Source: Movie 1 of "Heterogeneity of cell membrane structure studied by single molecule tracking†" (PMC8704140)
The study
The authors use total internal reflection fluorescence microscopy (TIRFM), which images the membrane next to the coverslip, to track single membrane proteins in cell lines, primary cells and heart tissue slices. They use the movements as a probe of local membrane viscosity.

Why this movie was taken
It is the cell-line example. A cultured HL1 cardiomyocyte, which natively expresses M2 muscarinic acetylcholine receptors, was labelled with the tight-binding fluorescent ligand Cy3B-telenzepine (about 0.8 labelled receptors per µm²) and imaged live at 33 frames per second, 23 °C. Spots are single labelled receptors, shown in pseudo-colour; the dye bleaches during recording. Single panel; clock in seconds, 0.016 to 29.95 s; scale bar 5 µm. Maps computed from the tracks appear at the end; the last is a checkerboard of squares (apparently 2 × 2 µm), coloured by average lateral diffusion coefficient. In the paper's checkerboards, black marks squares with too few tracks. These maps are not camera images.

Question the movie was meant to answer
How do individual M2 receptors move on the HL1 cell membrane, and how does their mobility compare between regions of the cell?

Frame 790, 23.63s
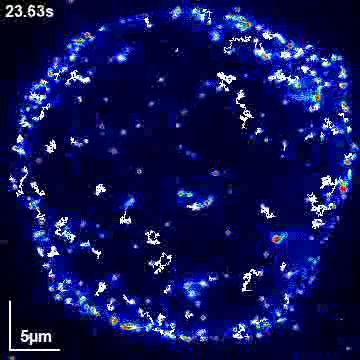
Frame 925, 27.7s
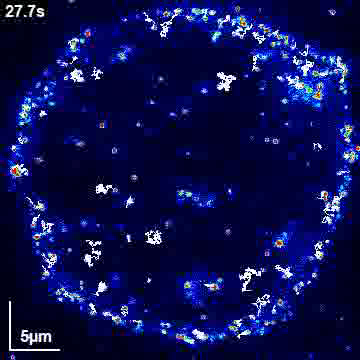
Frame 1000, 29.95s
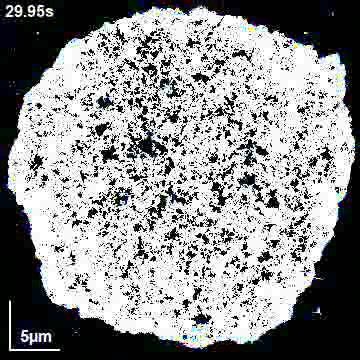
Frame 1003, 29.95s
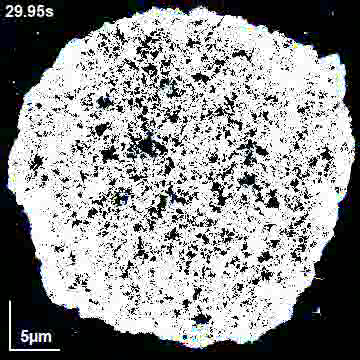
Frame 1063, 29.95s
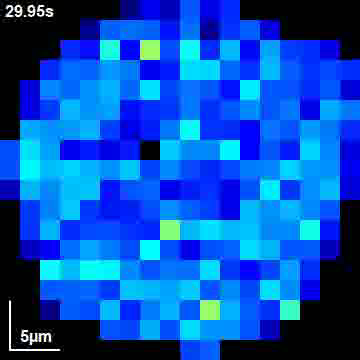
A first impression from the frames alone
A bright spot emerges from a long-lived glowing patch and creeps in one direction. Seen: a dim patch sits here from about 11 s. By 27.3 s a much brighter spot stands on its side and shifts steadily the same way by roughly 1 µm over 3-4 s, with a short, nearly straight overlaid track, unlike the tangled tracks elsewhere. The notes record the brightening and creep, but not that the spot arises at the older patch or that its track is straight. Inference: this could be a receptor-carrying vesicle or tubule leaving or extending from a compartment near the membrane along the cytoskeleton. A cluster in moving membrane could look similar. Antagonist-bound M2 is not expected to internalise strongly, so constitutive traffic would be notable.

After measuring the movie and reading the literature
One slow glowing spot creeps one way
In one movie of labelled heart-cell receptors, a single bright spot lit up beside a dim glowing patch and crept about 1.2 micrometres mostly one way over 8 seconds, as a small membrane carrier might, but one spot in compressed video cannot show what it was, what moved it, or that it left the patch.

The cause of this movement cannot be tested here: there is no cytoskeleton drug, vesicle marker, depth signal or raw intensity. What can be tested is whether the movement is real.

M2 receptors in HL1 cells are reported to diffuse freely, with mean D 0.12 µm²/s and linear mean-squared displacement. In the lower-centre of this cell a dim patch persists from at least 11.5 s. At about 21.0 s a spot begins to appear at its upper-right corner, 1.3 µm from the core, reaching a plateau in about 0.9 s. It is thus six seconds older than the first reader thought. It hardly moves over frames 733-781, then creeps rightwards, mostly in frames 793-889. Over 7.9 s it covers 1.24 µm net after drift correction, with straightness 0.78, an MSD exponent of 1.83-1.87 and speeds of 0.08-0.32 µm/s.

Drift is only about 0.1 µm. Until frame 865 both edges advance at near-constant width, which rules out two fixed emitters trading brightness, and the authors' white track lies behind the spot. The late segment is weaker: another spot touches it from after 877 to about 971, the palette saturates, and the brightening coincides with a codec keyframe at 889 and has largely faded from the core signal by 917-921 before returning.

It is 1 of 114 slow, long-lived spots in this movie to pass the criterion, and 0 of 94, 0 of 880 and 0 of 8 pass in Movies 2, 3 and 4. Those totals include stuck dye and perhaps overlay pixels, and the criterion was chosen after seeing the candidate. In fixed cells 18 of 880 exceed 0.5 µm net, though none is as straight. Against Brownian motion p is 0.0014-0.0022, but about 0.15-0.22 after allowing for 114 choices, so chance is not excluded.

My best explanation, an inference at about 45%, is a carrier or tubule tip at the ventral membrane moved by the cytoskeleton. Local flow of a cluster, chance, or debris remain open. Departure from the patch is not shown: no path from its core was seen, and I put it at 20%.

The paper text I read and its word search do not mention it; Fig. 1A is too coarse; supplementary Figs S2 and S4 were read as legends only. The nearest result, in the same cells with the same ligand, is free diffusion. Directed vesicle-like puncta in TIRF are known for TRPM8, and directed tracklets of CCR5 are under 0.5%. What remains is one plausible, ordinary example of slow near-membrane transport.

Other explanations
1. Local membrane or actin flow carrying an immobilised cluster: about 22%. For: a faint spot in the same patch (196,303) also moves about 0.2 µm rightwards after drift correction. Against: several times less, and the bright spot at (187,286) stays put while it can be isolated; its tracker jumps to a neighbour in frames 817-875 and after 973.
2. Chance: a slow Brownian object that happened to go straight: about 18%. For: p 0.0014-0.0022 becomes about 0.15-0.22 when chosen among 114 tracks; no null was run for the MSD exponent. Against: the next-best track is far behind, and the null's step size includes the drift itself.
3. Overlapping emitters shifting the centroid: about 8% for the whole creep, more likely for part of the late movement and brightening. Against: both edges moved 5-6 px by frame 865 at near-constant width, before the neighbour arrived.
4. Stage drift, overlay or codec: under 5% for the creep. Drift is about 0.1 µm, and the overlay would reduce the shift.
5. Moving non-specific dye aggregate or debris: cannot be excluded; it could carry out any of these motions.

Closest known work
Nearest opened by word search: PMC3605596, same group, ligand and HL-1 cells by TIRFM: free diffusion, no clustering, no upward MSD inflection, static spots ascribed to non-specific dye. Left as new: one directed-looking spot in such a cell, identity unknown.
PMC2952625 (opened by word search): TRPM8-EGFP puncta, read as vesicles, with stationary, Brownian, directed and confined modes in TIRF; D about 0.002-0.01 µm²/s, the same order as here. Same kind of behaviour; different protein and cells.
PMC9307273 (opened by word search): eGFP-CCR5, directed tracklets <0.5%, so rare directed GPCR tracks are expected.
PMC4496640 (opened by word search): agonist-driven M2 endocytosis; the passages returned say nothing of antagonist-bound transport.
PMC6283979, PMC4476042, PMC5589927, PMC4217495: abstracts only, not opened; agonist-driven endocytosis of M2 or D2, and kiss-and-run receptor exocytosis.

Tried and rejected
Stage drift: about 0.1 µm, too small. Two fixed emitters swapping brightness: rejected for frames 733-865. White overlay as source: rejected, it lies behind the spot. Whole-movie display rescaling: frame mean flat at 36-39 over 861-921. Not possible: dye-number steps (saturated colours) and raw frame-by-frame fits (every second frame kept, compressed), so 12-frame windows were used. Limits of my survey: overlay pixels were not masked and stuck dye was not removed, so 114, 94, 880 and 8 include some objects that are not mobile receptors; tracks were not drift-corrected; the linking limit (2.2 px per window) misses fast transport; the criterion was set after seeing the candidate, which is also its only positive control.

